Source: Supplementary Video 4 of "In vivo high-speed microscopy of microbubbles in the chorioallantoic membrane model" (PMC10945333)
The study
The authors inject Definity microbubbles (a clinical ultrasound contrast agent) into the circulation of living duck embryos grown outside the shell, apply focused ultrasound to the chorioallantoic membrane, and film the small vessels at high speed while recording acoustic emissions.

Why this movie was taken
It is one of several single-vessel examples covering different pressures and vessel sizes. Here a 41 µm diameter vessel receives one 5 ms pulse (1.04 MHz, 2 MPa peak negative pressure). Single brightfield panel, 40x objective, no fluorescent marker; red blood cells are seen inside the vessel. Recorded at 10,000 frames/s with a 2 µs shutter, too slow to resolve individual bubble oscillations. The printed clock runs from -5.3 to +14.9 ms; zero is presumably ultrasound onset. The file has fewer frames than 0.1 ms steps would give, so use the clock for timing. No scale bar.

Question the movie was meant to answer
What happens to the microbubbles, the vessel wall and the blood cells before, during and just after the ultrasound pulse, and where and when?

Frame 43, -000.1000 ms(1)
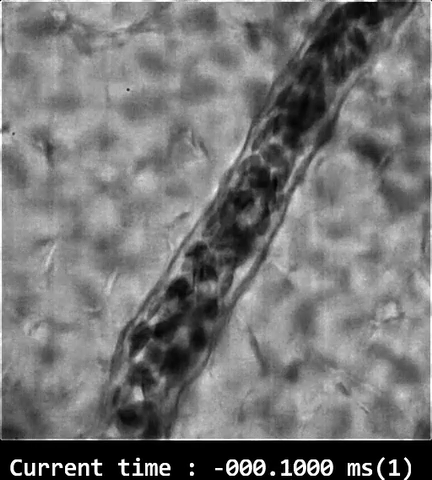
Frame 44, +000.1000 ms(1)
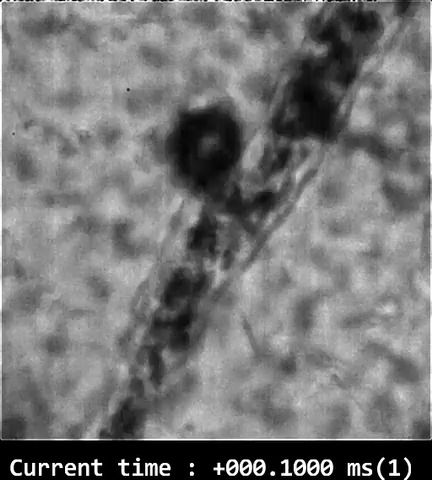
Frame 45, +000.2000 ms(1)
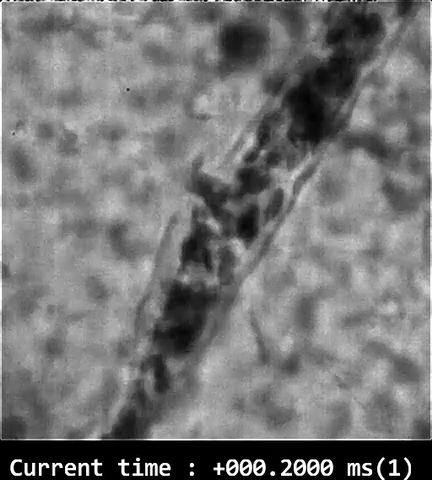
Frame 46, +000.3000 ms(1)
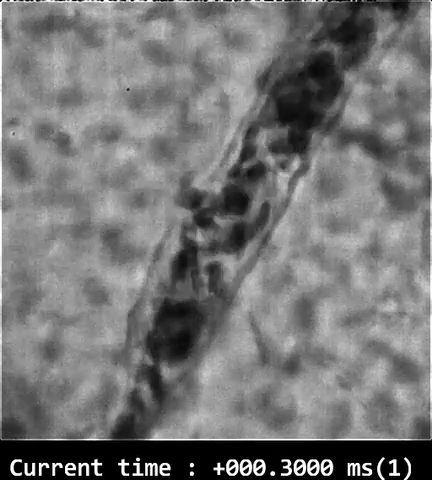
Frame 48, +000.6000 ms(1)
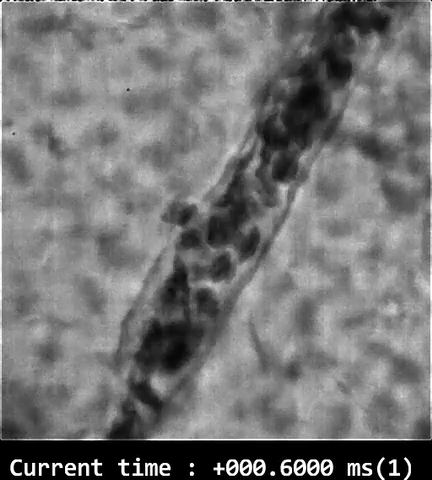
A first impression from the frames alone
The extravasated gas ends up displaced mainly along the vessel rather than straight out from the torn wall. Seen: at +0.1 ms a gas body wider than the vessel lies beyond the left wall, joined to the lumen by a neck. At +0.2 ms a smaller, blurrier body lies about 70 µm farther on, mostly toward the upper end and roughly parallel to the vessel. At +0.3 ms it is gone. A bubble simply pushed through the wall should continue outward along the neck. Inference: after exit, something else steers it, such as in-plane radiation force, rebound of the stretched wall and neck, attraction to other bubbles or a weak tissue plane beside the vessel. Two separate bubbles are also possible. The movement is about 0.7 m/s only if both bodies are the same bubble.

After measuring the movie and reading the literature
Escaping bubble keeps its oblique course through vessel wall
In the one event filmed here, the bubble that tears out of the vessel does end up mostly along it, but a frame missing from the movie and printed in the paper suggests it was already travelling that way before it left, so nothing need have steered it afterwards.

When ultrasound starts, gas in this 41 um vessel swells, tears the left wall and leaves. The first reader noticed that the gas then lies farther along the vessel rather than straight out from the tear, and inferred that something steered it after exit.

Two tests that would settle this could not be run: faster imaging of the same bubble, and pixel registration of the paper's figure. What follows rests on one event and three strobed positions.

The displacement is real. A body of about 86 px at (205,146) in frame 44 is followed by a smaller, blurrier body at (239,46) in frame 45 and none in frame 46. The move is about 106 px, 11 degrees off the vessel axis. With the figure's scale bar this is about 50 um, or 0.5 m/s if it is one body; the quoted 70 um is too large. Tissue shifts by at most 9 px and the camera dust spot not at all.

The inference fails because the movie omits a decisive frame. Its clock skips from -0.1 to +0.1 ms. The paper's Fig. 2D prints an earlier image: the gas first bulges the left wall much lower down, near (173,299) in movie coordinates, read by hand. From there to frame 44 it moves about 156 px at 78 degrees, then 106 px at 71 degrees. The nominal 7-degree turn is towards the vessel but within the assumed reading error (-16 to +2), and the tear lies within 7 px of the first line. Most simply, the bubble was already travelling obliquely along the vessel, broke out downstream of its first bulge and continued. The neck in frame 44 probably marks red cells drawn to the hole, not the bubble's path (inference).

Other movies do not make this a rule. Along-vessel travel appears in 0 of 2 other vessel exits: S2 climbs well away from its vessel and S5 goes outward. In S14 one body crosses a capillary bed, but its heading drifts from 28 to 51 degrees, so straight travel is not general and some later steering cannot be excluded.

What set the heading is untested. The beam's prevailing force is along the viewing axis, and blood flow of about 0.8 mm/s is far too slow.

The paper draws this displacement with arrows in Fig. 2D and discusses lateral exits; I found no comment on angle to the vessel. The nearest known result opened, PMC11798480, describes a bubble travelling up a vessel, leaving it and continuing through tissue. The event is already plotted and of a known kind, and the steering puzzle came from a missing frame.

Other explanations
1. Steering after exit (in-plane radiation force, recoil of wall or neck, attraction, weak tissue plane). For: a nominal 7 deg turn towards the vessel axis, and curved tracks in S14 and S2. Against: the turn is within assumed error, and the along-vessel component was at least as large before exit. The beam is coaxial with the objective, so the prevailing primary force is along the line of sight. About 15%.
2. Two or three independent bubbles, each seen once. For: low frame rate, different size and blur, nothing between frames; S6 shows several sites active at once. Against: one body at a time, nearly collinear, breach near the line. About 13%.
3. Attraction to gas in the dark upper-lumen clump near (320,110), which persists in frames 44-46 and may be packed cells or gas. Not testable. About 2%.
4. Drift or display artefact: excluded for the displacement by the fixed dust spot and tissue shifts of at most 9 px. The missing frame is real and caused the misleading impression of a straight exit followed by a turn.

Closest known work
PMC10945333 (source, opened): the same event drawn with direction arrows; no comment found on heading relative to the vessel.
PMC11798480 (Microbubble dynamics in brain microvessels, opened), nearest known: bubbles are driven tens of micrometres along vessels, puncture the wall and continue through tissue; its S6 Video is described as a bubble that 'traveled up the vessel before exiting the vessel and traveling through the brain parenchyma'. Same: along-vessel travel, exit, continued travel. Differs: rat brain slices, 0.2-1 MPa, motion along the beam, in-vessel speeds up to about 50 mm/s against about 0.5-0.75 m/s at 2 MPa here. Left as new: only the higher apparent speed and a heading across a coaxial beam, in one event.
PMC7605868 (not opened, abstract only): a bubble pushing a hydrogel channel wall.
PMC6863384 (not opened, abstract only): jetting with sudden translation at 200 kHz.

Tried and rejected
Automatic darkness tracking in S5 and S2 merged bubble with bulge or clot, so directions there are mainly by eye. Using S14 as support for straight travel was dropped: its headings drift by about 23 deg over three steps. A shared image direction across movies (a rig-frame force) was considered: about 71-78 deg (S4), near vertical (S2), 28-51 deg (S14), about 0 deg (S5); no common axis, n too small. Pixel registration of Fig. 2D was not possible; manual landmarks disagreed by several pixels. One script failed on a syntax error and was rerun.

